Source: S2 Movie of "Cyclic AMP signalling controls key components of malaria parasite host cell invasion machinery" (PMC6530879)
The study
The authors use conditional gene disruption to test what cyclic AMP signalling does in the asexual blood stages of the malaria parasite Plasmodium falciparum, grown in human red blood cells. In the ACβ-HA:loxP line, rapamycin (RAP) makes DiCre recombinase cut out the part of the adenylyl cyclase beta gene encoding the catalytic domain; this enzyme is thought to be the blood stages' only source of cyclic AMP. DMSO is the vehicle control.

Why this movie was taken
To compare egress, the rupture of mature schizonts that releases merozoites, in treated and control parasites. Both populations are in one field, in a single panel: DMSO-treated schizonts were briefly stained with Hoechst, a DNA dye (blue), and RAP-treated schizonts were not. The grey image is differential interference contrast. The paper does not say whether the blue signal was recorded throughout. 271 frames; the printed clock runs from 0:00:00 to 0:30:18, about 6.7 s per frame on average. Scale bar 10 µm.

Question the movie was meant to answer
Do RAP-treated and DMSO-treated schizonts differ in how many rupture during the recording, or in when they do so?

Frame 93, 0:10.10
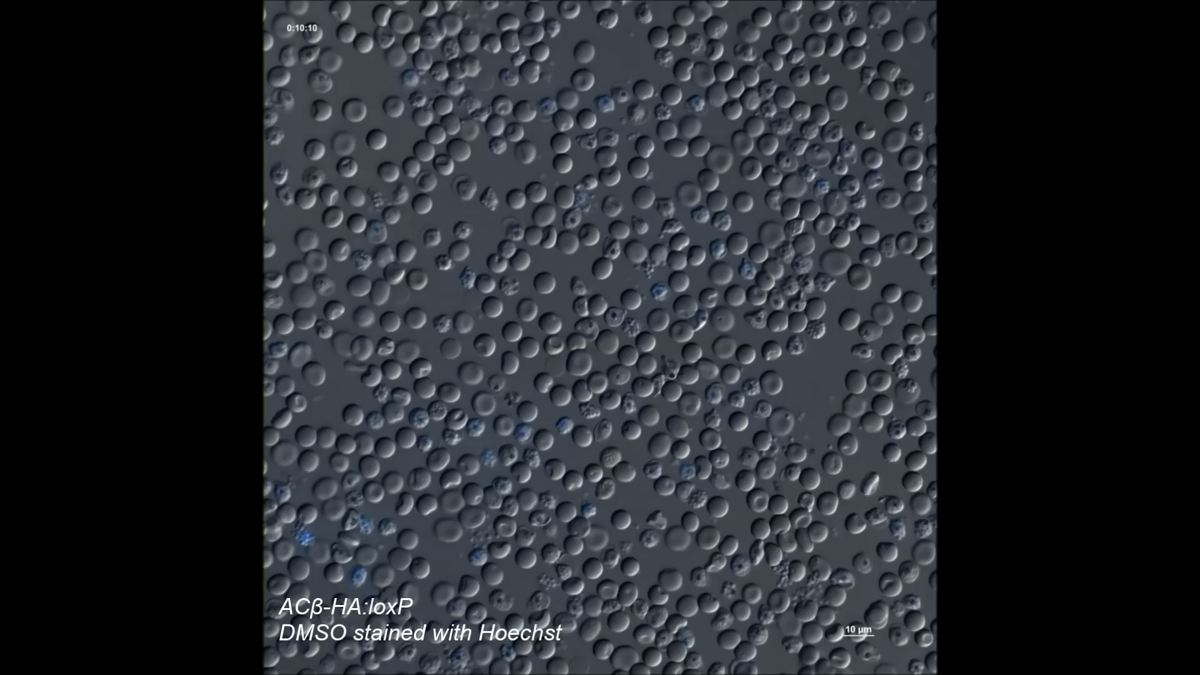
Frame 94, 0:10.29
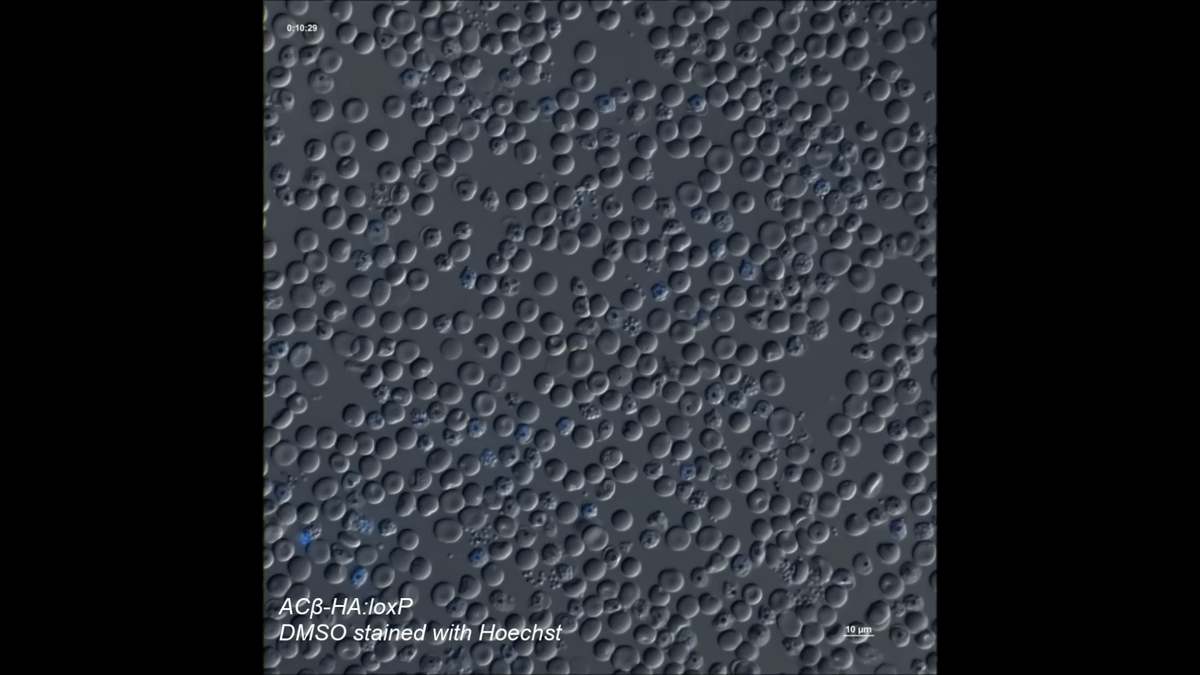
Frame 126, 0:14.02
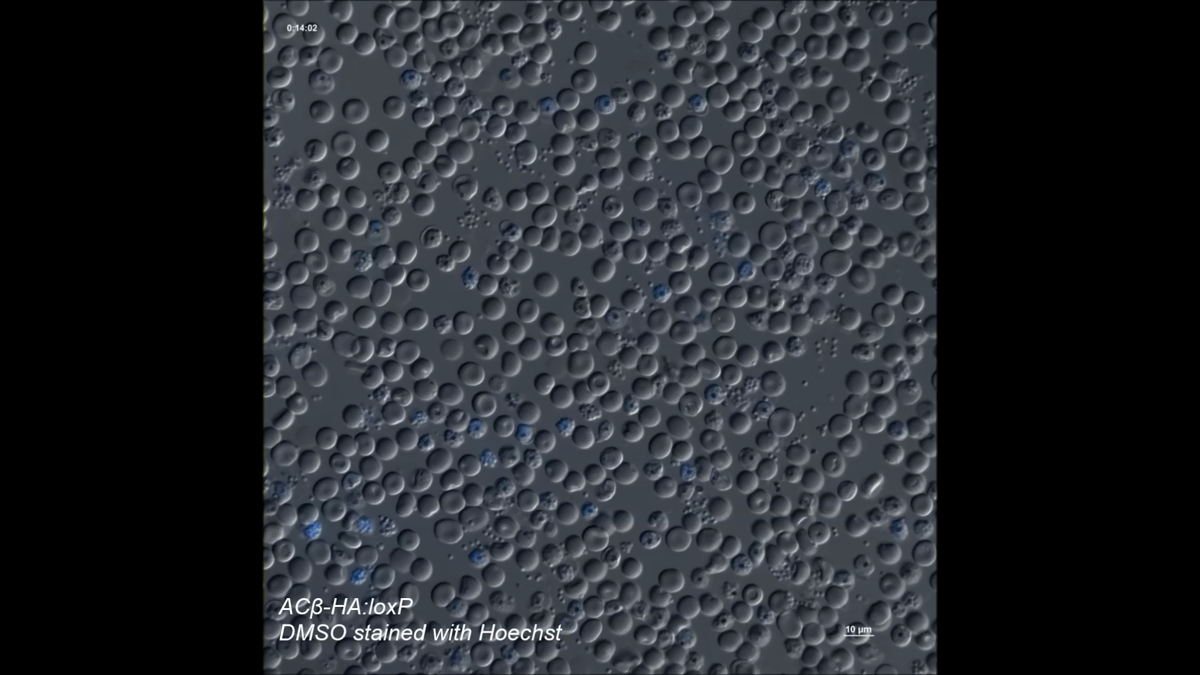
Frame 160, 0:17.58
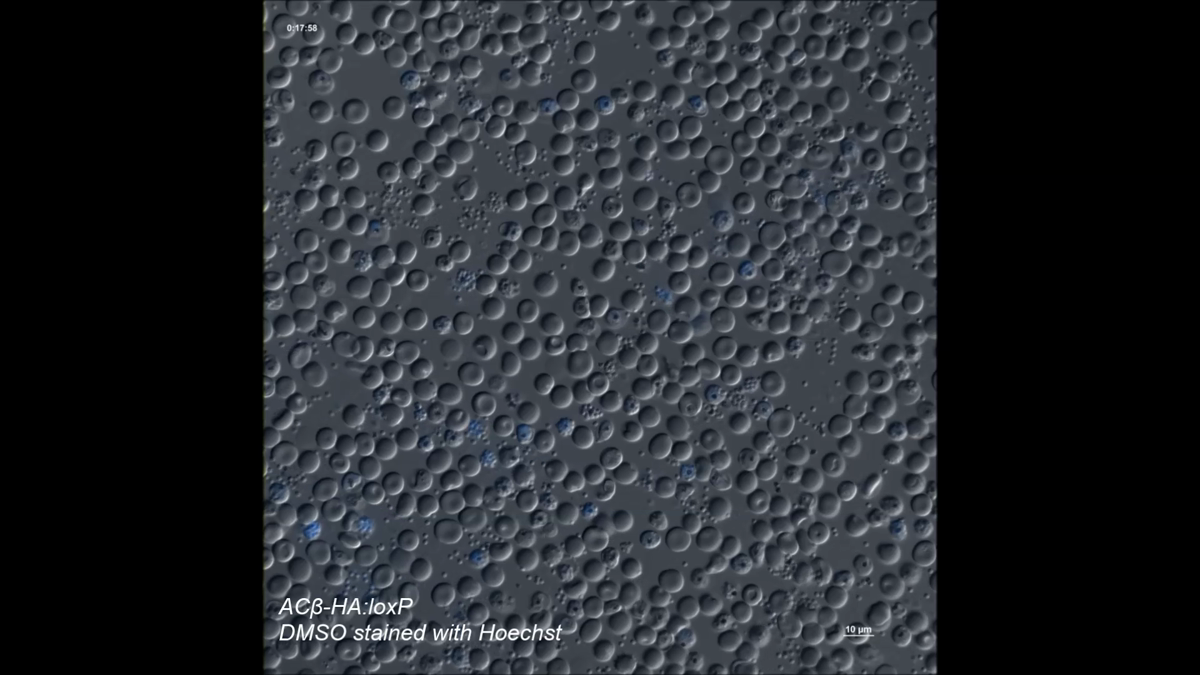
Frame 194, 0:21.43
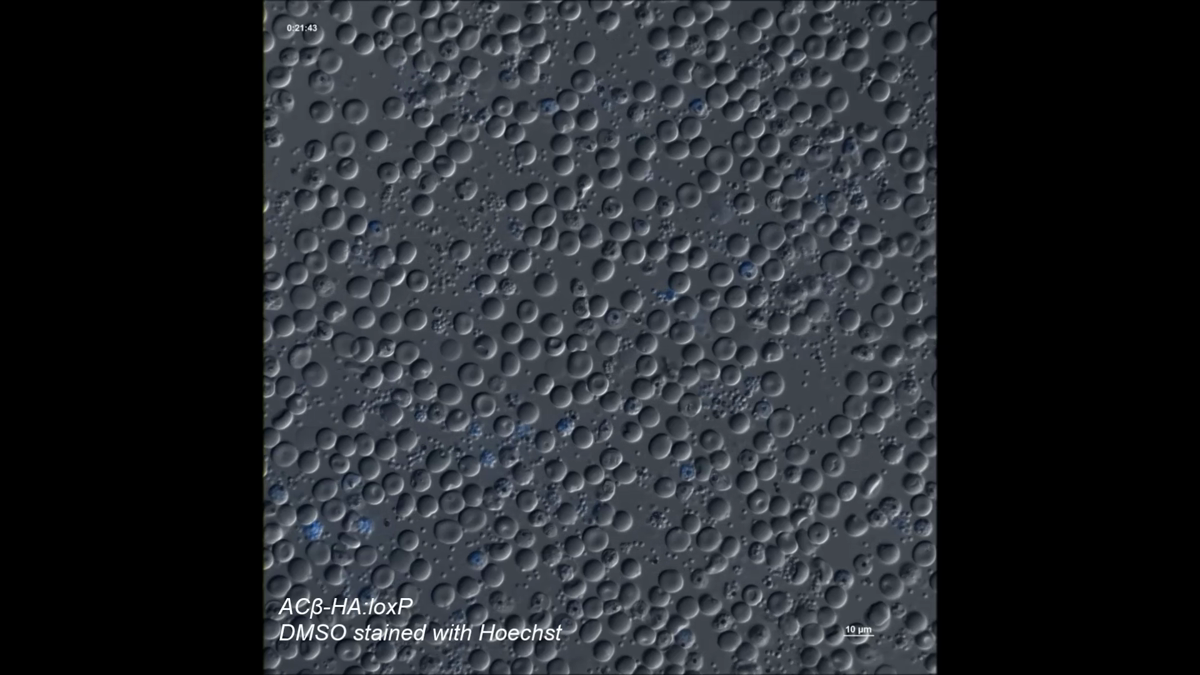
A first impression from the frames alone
Several controls open in two steps, lingering as a rosette for one to two minutes, whereas most unstained schizonts are recorded as bursting in one quick step. Frames: a left-edge control loosens at about 10:50 but its merozoites separate only around 13:10. The bright control just above the caption is compact with a dark centre at frame 116, irregular by frames 124 to 126, still bunched at frame 139 and scattered by frame 147. An upper-left control loosens from about 19:03 and disperses by 20:08, and a mid-field one stays clumped. Many unstained cells go from compact to spray within 5 to 25 s. Established knowledge: vacuole and red cell membranes fail in sequence, and dispersal needs both to open. Inference: the intermediate may be an opened vacuole inside an intact or resealed host membrane, or merozoites still stuck together. The bias toward stained cells could come from Hoechst or light damage, from cyclic AMP affecting merozoite adhesion, or from the stain making the rosette stage easier to notice.

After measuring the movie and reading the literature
Slow two-step egress, not shown to follow stain
In 9 of 98 scored ruptures, malaria-infected red cells held their daughter parasites in a flower-like cluster for about a minute or more before scattering them, and 7 of those 9 were unstained cells, so the behaviour is not special to the stained controls.

To release merozoites, a malaria schizont must open two membranes: its vacuole, then the red cell. The first reader saw Hoechst-marked controls linger as a rosette while unstained mutant cells seemed to burst at once. Three tests the claim needs could not be run: a dye-swapped movie, membrane markers, and scoring by a second, naive reader. I had seen the named cells in colour before scoring.

Slow openings are real. The left-edge control is a rosette from frame 98 to 118, 138 s; the caption control for about 130 s; another stained cell for over five minutes. Of the other named cells, the upper-left one lasts under a minute, the mid-field one stays clumped, and the upper-right one was seen only coarsely.

The contrast is not supported. Of 98 usable ruptures found on the red channel and scored on DIC before measuring blue, nine held a rosette for about 65 s or more: 2/22 stained and 7/76 unstained (p=1.0), or 4/27 against 7/76 (p=0.47) after adding missed stained cells. Typical delays were 2-3 frames in both groups.

Evidence against my reading: medians lean slightly slower in stained cells (not significant), and pooling rosettes with lasting clumps, after an extra search that added only slow stained cells, gives 10/27 against 13/76 (p=0.06, lower with other cut-offs). Equal search gives 5/22 against 13/76 (p=0.54). A two- to threefold difference is not excluded.

In the PKAc movie, 5/31 unstained and 2/53 stained bursts held a rosette (p=0.09, opposite direction), though blue leaking from neighbours makes those stain calls weak. One unlabelled DMSO cell in S3 also passes through a brief rosette.

The likeliest reading is ordinary variation in how long an opened schizont holds its merozoites. The mechanism is untested: 6 of 11 rosettes viewed closely dispersed abruptly, as if a barrier gave way, but 5 loosened gradually.

The paper measures only how many cells rupture and when; Fig 4B,C show the dye was swapped between videos. The nearest opened paper describes SERA5-null merozoites transiently trapped in clusters and dispersing over minutes; another scores delayed steps and clumped merozoites as abnormal egress in LCAT-null cells, in the same assay. What remains new is only a rough rate in these two lines.

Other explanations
1. Hoechst or light damage slows release. For: two very bright clusters stay clumped throughout; unequal-search pooling 10/27 against 13/76 (p=0.06). Against: 7/76 unstained cells show held rosettes; S1 only 2/53 stained. Not testable without a dye-swapped movie. About 10% as a real contributor.
2. Intact cyclic AMP signalling slows dispersal in controls. For: fully confounded with rival 1, so the same lean applies. Against: 7/76 unstained, presumably RAP-treated, cells linger too. About 5%.
3. Merozoites stick together after both membranes open. For: 5 of 11 viewed rosettes loosened gradually; clusters such as k74 and k98 never disperse. Against: 6 of 11 dispersed abruptly. About 30% as the main cause.
4. Focus change or the frame 93-94 jump mimics opening. Against: onsets are spread over many frames and individual merozoites resolve. Under 3%.

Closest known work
PMC5500368 (opened, passages), nearest: SERA5-null merozoites form clusters transiently trapped in partly ruptured membranes and disperse over several minutes, against 'explosive' control egress. Same morphology; there it is a mutant effect, here a minority of controls and unstained cells.
PMC10325081 (opened, passages): normal egress has PVM rupture within seconds, then host membrane rupture; LCAT-null cells show delays between steps and clumped merozoites, scored as abnormal egress, more often than mock-treated cells, with Hoechst alternated. Baseline rate in mock cells not seen by me.
PMC4608996 (opened, passages): MSP1 truncation traps merozoites in partly ruptured cells; same two-population Hoechst assay.
PMC11731718, PMC5824807 (openings in search results only): sequential rupture of two membranes (the latter in P. berghei gametocytes).
Left as new: only a rough rate of held rosettes in these two lines (9/98 and 7/84), not a new phenomenon.

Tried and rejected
One-frame texture detection of schizonts: dominated by red cell edges. Automatic template-decay lag: weak support only; it returned no value for many of the longest or clumped cells. S1 blue values for k70 and k116 contaminated by stained neighbours, reassigned by eye. Excluded from the 106: k1, 31, 45, 68, 80, 81, 101 as not scorable, and k38 as a duplicate of k82. An attempt to run S1 in full memory failed and was rerun cropped.

